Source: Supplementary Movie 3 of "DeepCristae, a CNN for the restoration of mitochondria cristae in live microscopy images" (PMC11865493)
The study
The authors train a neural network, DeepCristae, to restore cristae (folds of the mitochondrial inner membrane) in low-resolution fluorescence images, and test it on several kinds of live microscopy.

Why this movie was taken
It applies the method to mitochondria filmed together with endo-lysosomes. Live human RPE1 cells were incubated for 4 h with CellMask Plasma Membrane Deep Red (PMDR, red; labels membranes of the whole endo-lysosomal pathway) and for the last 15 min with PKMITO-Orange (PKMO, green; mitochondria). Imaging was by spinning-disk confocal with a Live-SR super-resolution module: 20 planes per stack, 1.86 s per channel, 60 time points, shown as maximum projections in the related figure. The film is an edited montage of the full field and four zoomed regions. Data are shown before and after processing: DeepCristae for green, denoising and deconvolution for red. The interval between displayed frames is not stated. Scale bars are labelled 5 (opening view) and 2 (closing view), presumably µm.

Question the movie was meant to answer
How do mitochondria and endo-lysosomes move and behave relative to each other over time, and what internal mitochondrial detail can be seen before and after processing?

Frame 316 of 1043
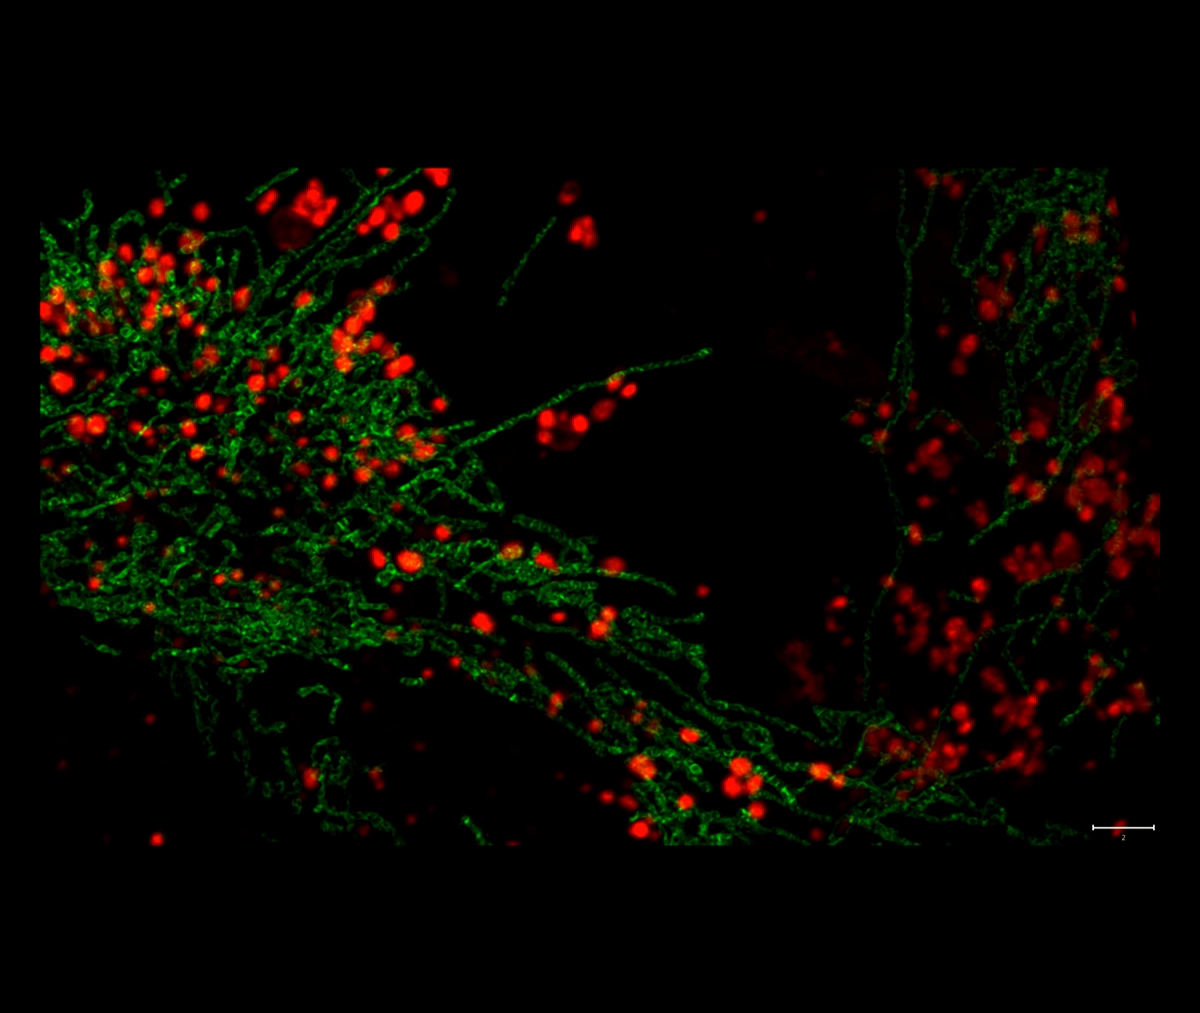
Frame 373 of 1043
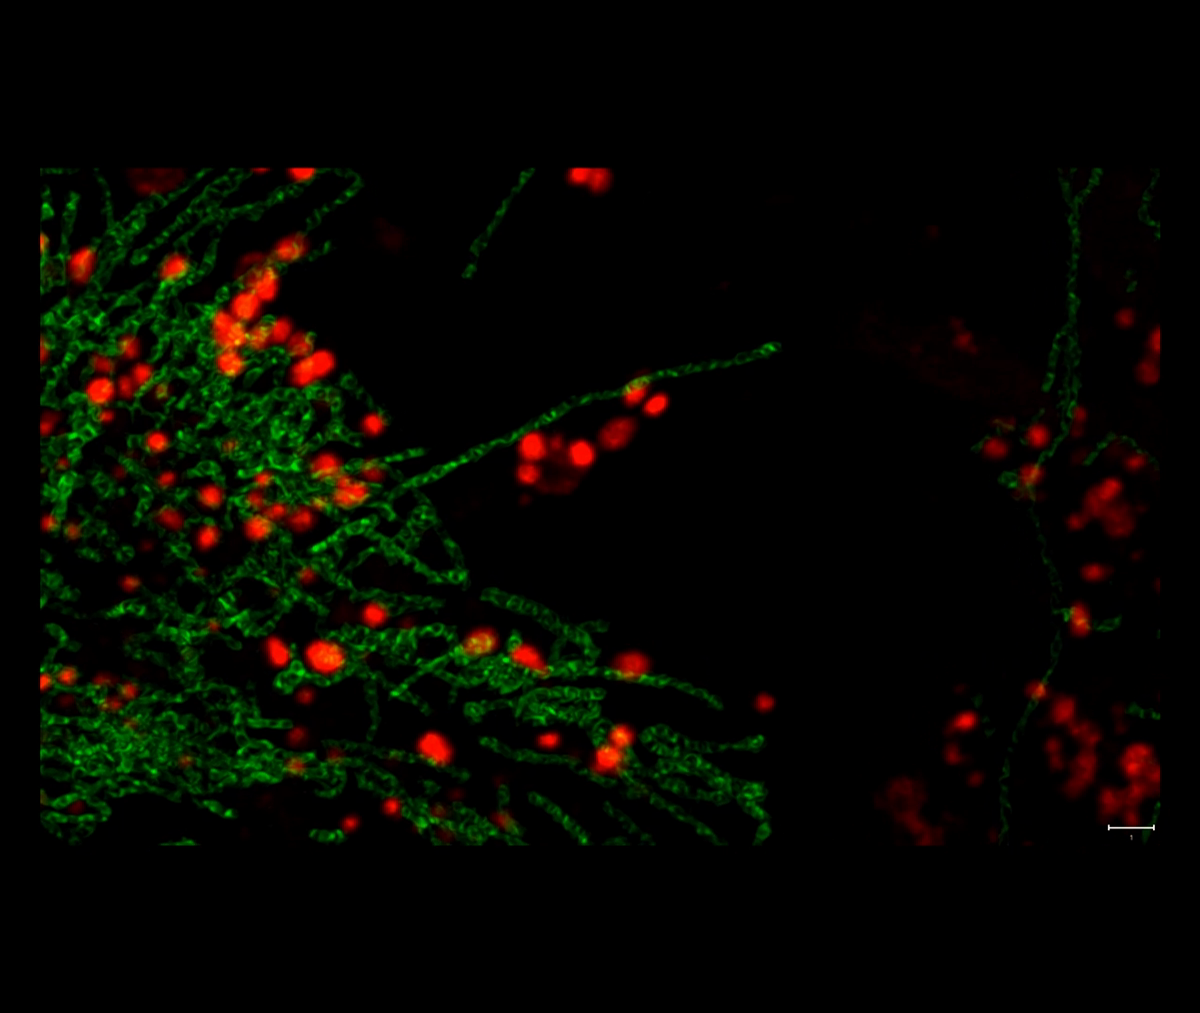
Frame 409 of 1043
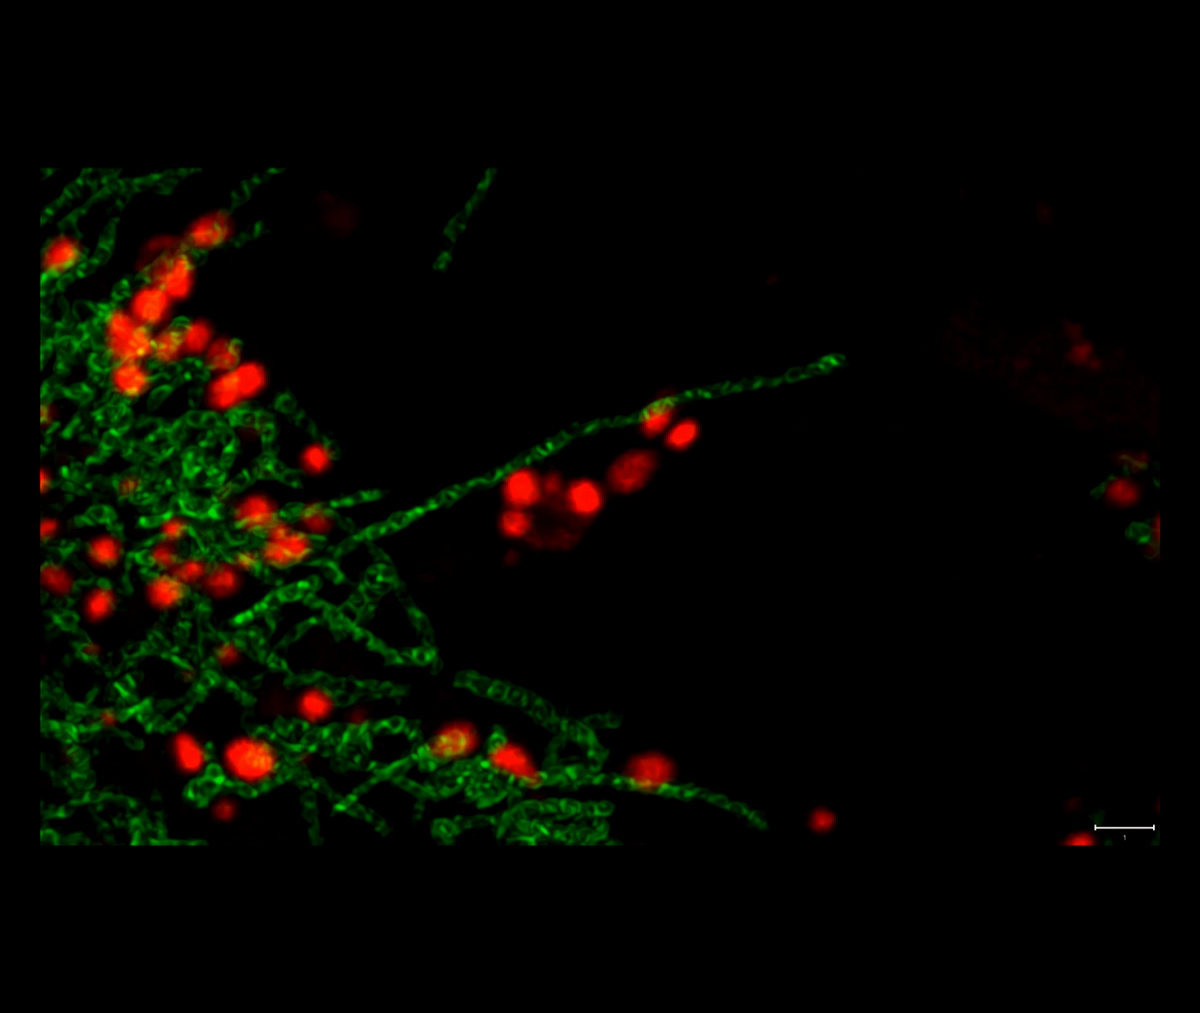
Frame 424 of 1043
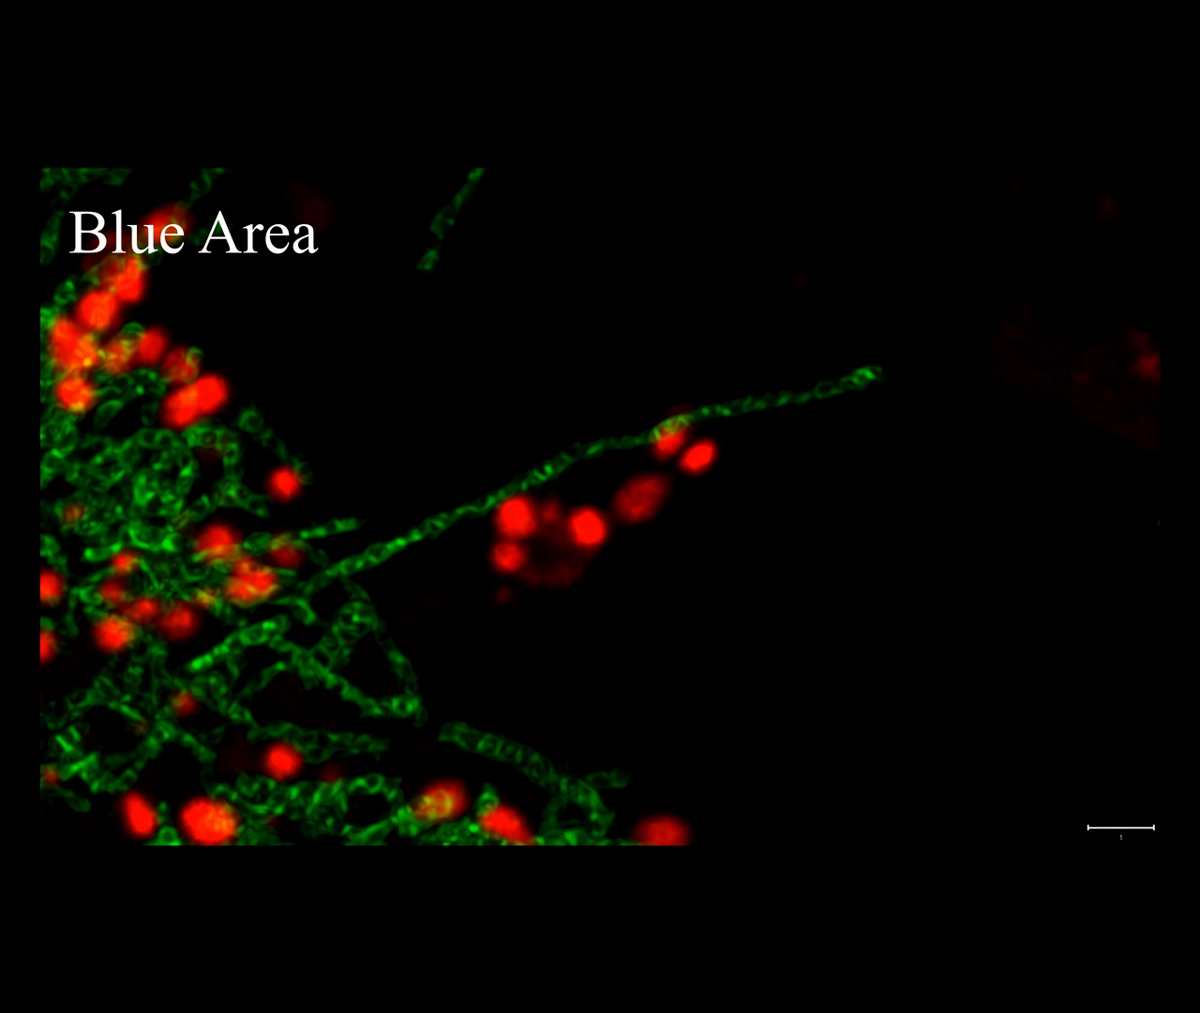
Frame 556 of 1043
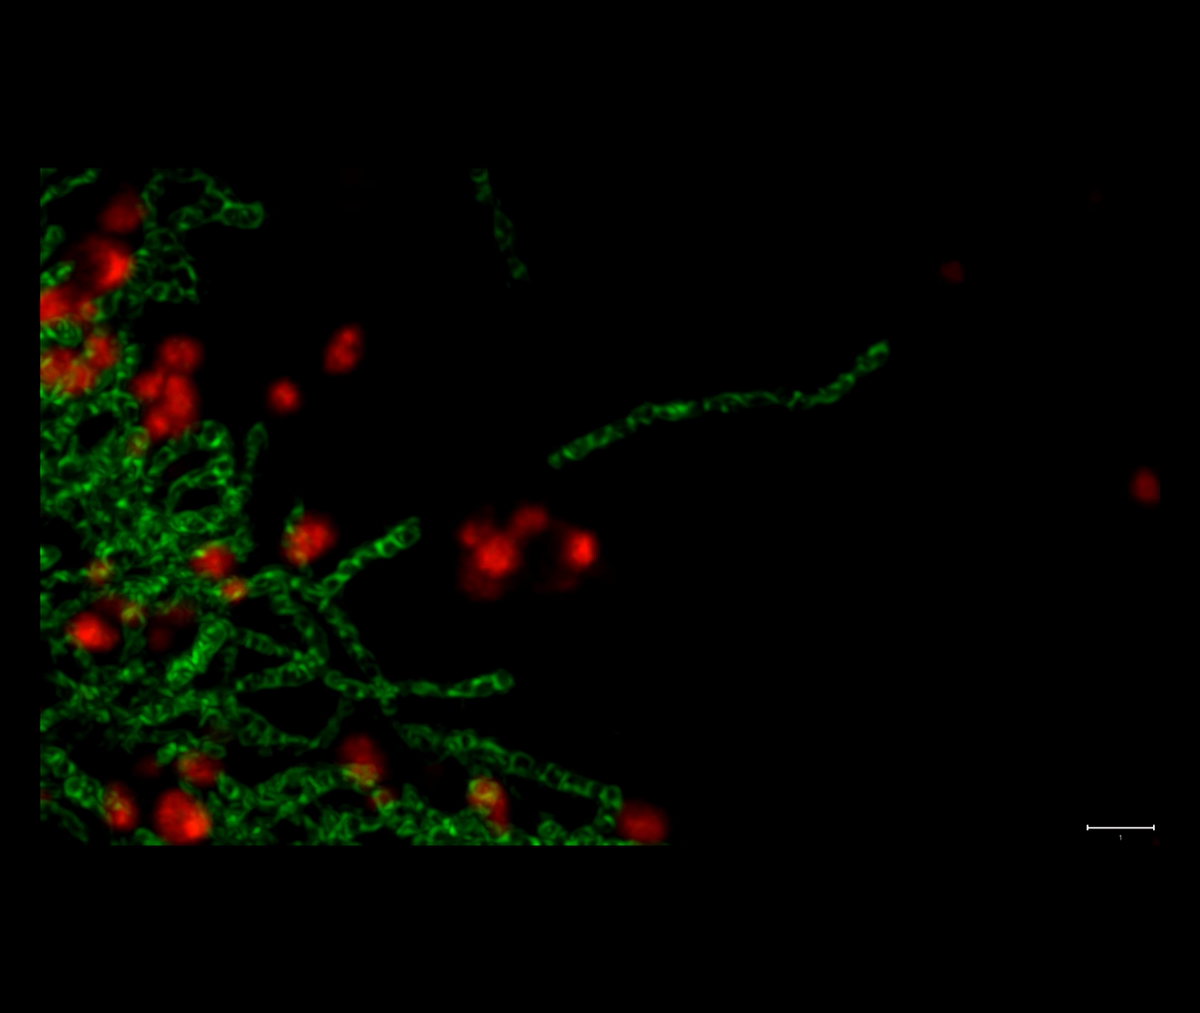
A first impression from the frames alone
An endo-lysosome sits at the mitochondrial tip near its furthest reach, then is gone when the tubule has recoiled and buckled. Seen: at frame 424 the tip carries no PMDR compartment. At 447 the tubule is straight, its tip is further out, and a bright endo-lysosome sits right at the tip. At 476 the tip is bare and pulled back, the shaft is wavy and the break is marked. At 506 dim puncta lie further out, beyond the tip. Inference: the endo-lysosome may have pulled or anchored the tip while a motor moved it outward, and its release let the stretched tubule recoil. That would give lysosomes a mechanical role upstream of division, distinct from marking the cut site. Alternative: it passed along the same microtubule and the recoil had another cause.

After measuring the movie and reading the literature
Lysosome passes mitochondrial tip; stretch comes afterwards
In one filmed event, a lysosome-like compartment slid along a mitochondrial tubule, paused at its free end and left, but the tubule reached furthest only after that and pulled back later still, so the compartment's leaving did not directly trigger the pull-back.

What cannot be tested comes first: there is no microtubule, motor or ER label, no depth and no perturbation, and this is one event in one cell.

A lone mitochondrial tubule reaches out of the dense network of an RPE1 cell and later divides. The first reader saw an endo-lysosome at its tip near full reach, then a bare, recoiled, wavy tubule, and suggested that the compartment held the tip out and that its release let the tubule spring back.

The pieces exist, but not in that order. With the camera still, a bright endo-lysosome slides outward 73 px while the tip drifts 9 px inward, and lies at the tip in frames 447-453. During contact the tip does not advance. The body is about 1 µm beyond it at 459 and gone by 461. Only then does the tip surge, from x=863 to 926 at frame 467. Retreat starts at 473 and takes it to 810 by 485. On inferred timing, loss of contact precedes recoil by 30-37 s. The first reader's refuting conditions on speed and timing are met.

The bend is small: contour over chord reaches only 1.06, while the path shortens by about a third. Zoom, drift and folded playback do not explain this.

Several measurements go against my simple reading. Green density falls as the tube lengthens and recovers as it shortens, as under tension. The first surge step coincides with the body's exit, and the tip stops almost exactly where the body had been. So a tether remains possible. On the other side, a second surge (487-501) had no body at the tip, though it is confounded by the split. A mid-shaft lysosome cluster runs about 1 µm inward in the very step when the shaft bends; it may be a cause or merely be carried along. Three other tip encounters here and one in Movie 4 show no recoil on release, most judged by eye.

The simplest account is an organelle passing while the mitochondrion undergoes ordinary dynamic tubulation, which is known to be KIF5B-driven and to extend and retract. Force-pulled tubules that divide or retract are also published, with hitchhiked organelles already named as a pulling source. What is left as new is only the order of events at one tip. The source paper reports blue-inset contacts and the split, not tip behaviour. Its T1 thumbnail may be mislabelled: it resembles frames 481-483, not the T1 overview.

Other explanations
1) Tip body anchored or pulled the tubule and its release caused recoil (first reader). For: body at tip at 447-453; the tube seems to stretch and relax (r=-0.68). Against: no shared outward motion, furthest reach after it left, long delay to recoil; 0 of 3 other encounters repeat it. About 0.03.

2) The departing body dragged the tip by an unseen tether. For: the tip advances 39 px in the step when the body vanishes and reaches the body's former place. Against: about 1 µm already separated them at 459; if the body is the top-edge object it went mainly upward while the tip went sideways; a second surge occurred with no bright body near. About 0.13.

3) The mid-shaft endo-lysosome cluster pulled the shaft and set off the bend. For: between 471 and 473 its bright bead moves from (663,499) to (602,542), about 1.1 µm inward, as the shaft at x=640 drops 19 px and the tip pulls back 37 px; the cluster overlaps the shaft at 467-471. Against: one event in a projection; the cluster may just move with the shaft; the tip retreats about 60 px more after the cluster stops. About 0.16.

4) Display, camera, drift or depth artefact. Bar fixed and drift small; but in a maximum projection apparent contact may be overlap, and a tip leaving the stack would look shorter. About 0.03.

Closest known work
Nearest: PMC10998583 (opened, passages): tensile force pulls thin tubules from mitochondria, which divide or retract; it cites earlier work that motors or hitchhiked organelles supply the pull. Same: extension, retraction, division. Differs: thin tails and optogenetic kinesin, no lysosome-release step. Left as new here: only the order of events at one tip.
PMC7478960 (opened, passages): KIF5B-driven tubules extend and retract along microtubules. Same: surge and retraction without need of a lysosome. Differs: nucleoids, ER contacts.
PMC5670236 (opened, passages): lysosomes adhere to, are trapped by, or carry and exchange mitochondria. Differs: no tubule-tip recoil.
PMC8429648 (not opened, abstract): ER recruits lysosomes to the division site; not the tip.
PMC5679753 (not opened, abstract): mechanical force triggers fission; external or pathogen force.
PMC11318672 (not opened, abstract): mitochondria hitchhike on ER tubules; makes an unseen ER link possible.

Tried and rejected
Reading frame 447 as further out than 424: the camera was still zooming until about 429; with it still, the tip at 447 is slightly inward. Treating the dim puncta at 506 as the released tip body: far dimmer, and one was earlier at the shaft kink. Reversed playback in the Blue area: excluded by the correlation matrix; the Green area does seem to run backwards in its opening pan (781-789 mirrored by 791-797), so its order there is unsafe. Green dips near the fission arrow as a constriction clock: dropped, because the drawn arrow overlaps the shaft. Orange and Green tip coordinates jump with threshold and panning and were used only qualitatively.

